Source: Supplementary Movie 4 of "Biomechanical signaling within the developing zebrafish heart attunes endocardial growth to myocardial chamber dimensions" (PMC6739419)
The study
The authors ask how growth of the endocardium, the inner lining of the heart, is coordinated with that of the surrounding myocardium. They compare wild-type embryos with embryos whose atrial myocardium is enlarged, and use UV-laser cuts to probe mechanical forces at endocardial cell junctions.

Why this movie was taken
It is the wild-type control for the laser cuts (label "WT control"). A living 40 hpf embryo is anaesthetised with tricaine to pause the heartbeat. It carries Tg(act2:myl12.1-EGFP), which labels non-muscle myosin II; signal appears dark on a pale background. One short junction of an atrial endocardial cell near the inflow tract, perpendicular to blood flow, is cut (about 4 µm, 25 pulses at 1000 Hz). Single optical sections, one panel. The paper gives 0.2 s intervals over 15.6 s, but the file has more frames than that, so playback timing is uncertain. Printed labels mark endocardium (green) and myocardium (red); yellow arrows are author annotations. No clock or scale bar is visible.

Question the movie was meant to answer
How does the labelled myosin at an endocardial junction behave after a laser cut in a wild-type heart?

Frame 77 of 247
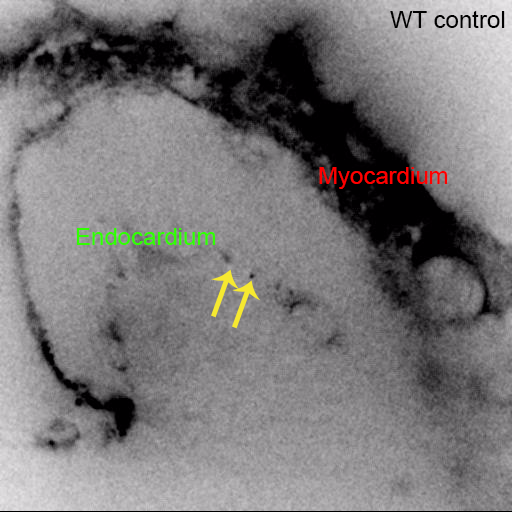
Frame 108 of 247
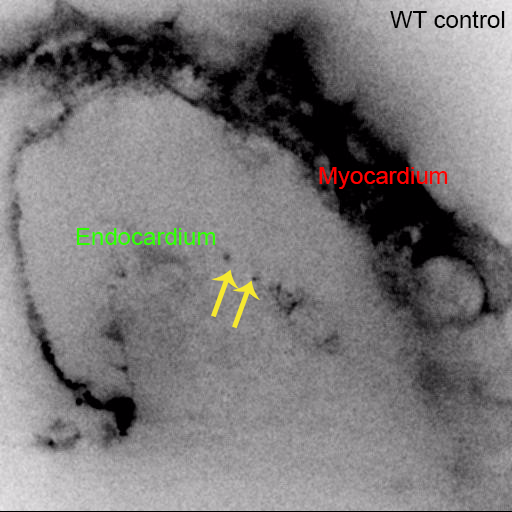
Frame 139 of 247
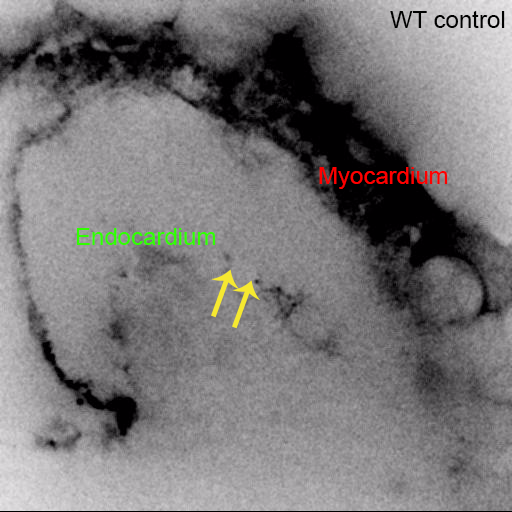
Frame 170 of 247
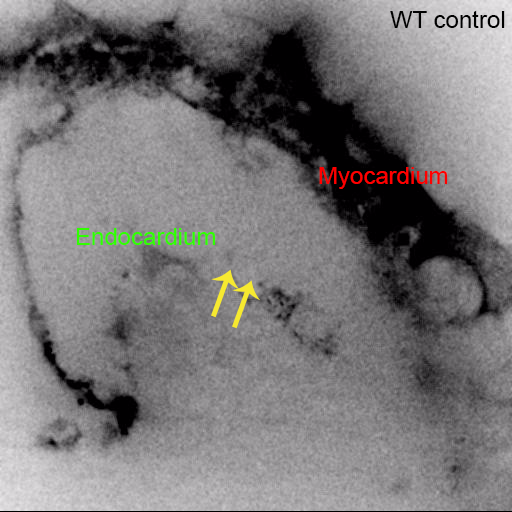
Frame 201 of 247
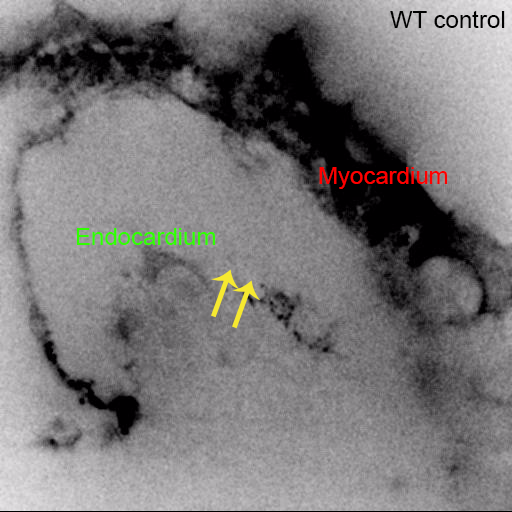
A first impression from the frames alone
The wound widens while the tissue containing it shortens. Seen: the two cut-end foci move apart until the far one fades, while landmarks farther out on both sides move toward each other and the thick myocardium hardly shifts. Inference: the segments between each cut end and its outer landmark must be shortening, so the flanks take up both motions. Passive relaxation away from a cut would push flanking landmarks outward or leave them still, so a second process (active flank contraction, or global slackening of the lining) seems to begin after the fast recoil. Flank shortening could also concentrate existing myosin without new recruitment.

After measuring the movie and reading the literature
After the cut, heart lining shortens beside it
In 2 of 4 anaesthetised zebrafish hearts filmed after a laser cut in the inner lining, the lining beside the cut later shortened and gathered myosin while the surrounding lining moved toward the still-open gap, but whether cells actively contract was not tested.

What is missing comes first: there is no uncut or off-target UV time-lapse of this reporter, no myosin inhibition, no three-dimensional tracking and no calcium readout. Active contraction is therefore inferred.

The movie was made to measure how quickly a cut endocardial junction springs apart. The two cut ends separate from 19 to 33 pixels by frame 90, then slowly to about 44. The first reader claimed that the lining containing the wound meanwhile shortens.

In this heart it does. The span from far-side lining to the patch beyond the near cluster was steady before the cut (224.3-224.6 px), lengthened to 225.9 as passive recoil predicts, reversed near frame 88 and fell to 209. The near flank lost 29% of its length. One correction is needed: the far flank shortens only during recoil, then moves toward the wound as a block. Lining around much of the atrium moves inward while the thick wall moves little.

Signal summed over a band following the near flank rises 44%, more than in-plane crowding allows, although material entering the focal plane could contribute.

Across the movies, shortening with myosin build-up occurs in 2 of 4 cut hearts: wild type and Wnt8a. The nkx morphant shows inward movement without the build-up; the cdh5 morphant lacks outer landmarks. With one heart per condition, no genotype claim is possible.

Some measurements count against the reading. One far-side landmark already drifted inward before the cut, at nearly half its later rate. Field-wide speeds hardly change across the cut. The myosin rise does not precede shortening. Several structures enter or leave focus.

I favour a delayed injury contraction beside the cut (about 55%). Movement of a curved sheet through one optical plane is the main rival (20%); chamber slackening (15%) may contribute and better fits the nkx movie.

Fig. 4 shows the gap to 15.6 s in a tight crop and quantifies initial recoil. Methods mention avoiding whole-heart tension release and analysing only cuts without immediate wound response. I could read only the legends of Supplementary Figs 4 and 7. If frames are 0.2 s apart, most of the shortening follows the published window. I did not re-measure recoil velocities.

The nearest opened paper shows calcium-triggered myosin recruitment and contraction, peaking at 30 s, in fly epithelium. What is left as new is the endocardial setting: an ordinary kind of response in a new place, seen in two hearts.

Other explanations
1. Out-of-plane movement or tilt of a curved sheet (about 20% as main cause). For: far end fades, a cell near x=160, y=262 and a ring near x=235, y=350 come into view. Against: 29% by tilt alone needs about 45 degrees while foci stay sharp; Wnt8a repeats it. It could add to both shortening and new foci.

2. Slackening or deflation after puncture (about 15%). For: lining on nearly every side moves inward, including in nkx without myosin build-up. Against: delayed, uneven, and in WT the far flank holds its length while the near flank gains signal.

3. Slow drift or contracture unrelated to the cut (about 7%). For: L2 pre-cut drift; 43 pre-cut frames only. Against: L1-outer span flat before the cut; thick wall barely moves.

4. Passive elastic recoil alone (about 3%). It fits only the outward phase to about frame 80.

5. Redistribution without recruitment, a variant of the above rather than a separate cause: the sum rises in WT and in Wnt8a, so in-plane crowding is insufficient, but material from other planes is not excluded.

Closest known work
NEAREST OPENED: PMC6893293 (by keyword). UV calcium release in fly epithelial cells activates and recruits myosin II via ROCK; contraction peaks about 30 s. Same: delay of many seconds, myosin gathering, contraction. Different: no wound, fly epithelium, cause demonstrated there and untested here.

PMC3629559 (by keyword): laser wounding of fly epidermis sends a calcium wave about 39 um from the margin. The passages returned did not measure contraction or myosin.

PMC12848307 (by keyword): zebrafish vessel endothelium, laser cuts with recoil over seconds and actomyosin-driven constriction; no later flank contraction in the passages read.

PMC5680264 (by keyword): VE-cadherin tension sensor in zebrafish; nothing relevant returned.

PMC3994776 (abstract only): fly wound repair, contractile cable and role of cells several rows back.

LEFT AS NEW: only the setting, zebrafish atrial endocardium after a single-junction cut, in 2 of 4 hearts. Ten searches found no such report (e.g.), which is weak evidence of absence.

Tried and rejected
Fixed-box intensity sums were replaced by a moving band. In fixed boxes the rise is smaller (near cluster mean 140.6 to 153.9). The first far-end track slid along with the static arrow, so ends were refitted with arrows masked. Global drift and magnification were rejected by regional shifts. Persistent far-flank shortening was tested and not found. Field-wide speed as a test of convergence did not discriminate before from after. One tracking batch crashed at an image edge and was rerun. Not used: skin track in WT (moves -0.6 px inward, label nearby), Wnt8a left lining track (already drifting before the cut) and cdh5 right-lining track (unstable). In cdh5 the myocardium moved about 5 px outward after the cut, so a still myocardium is not general.

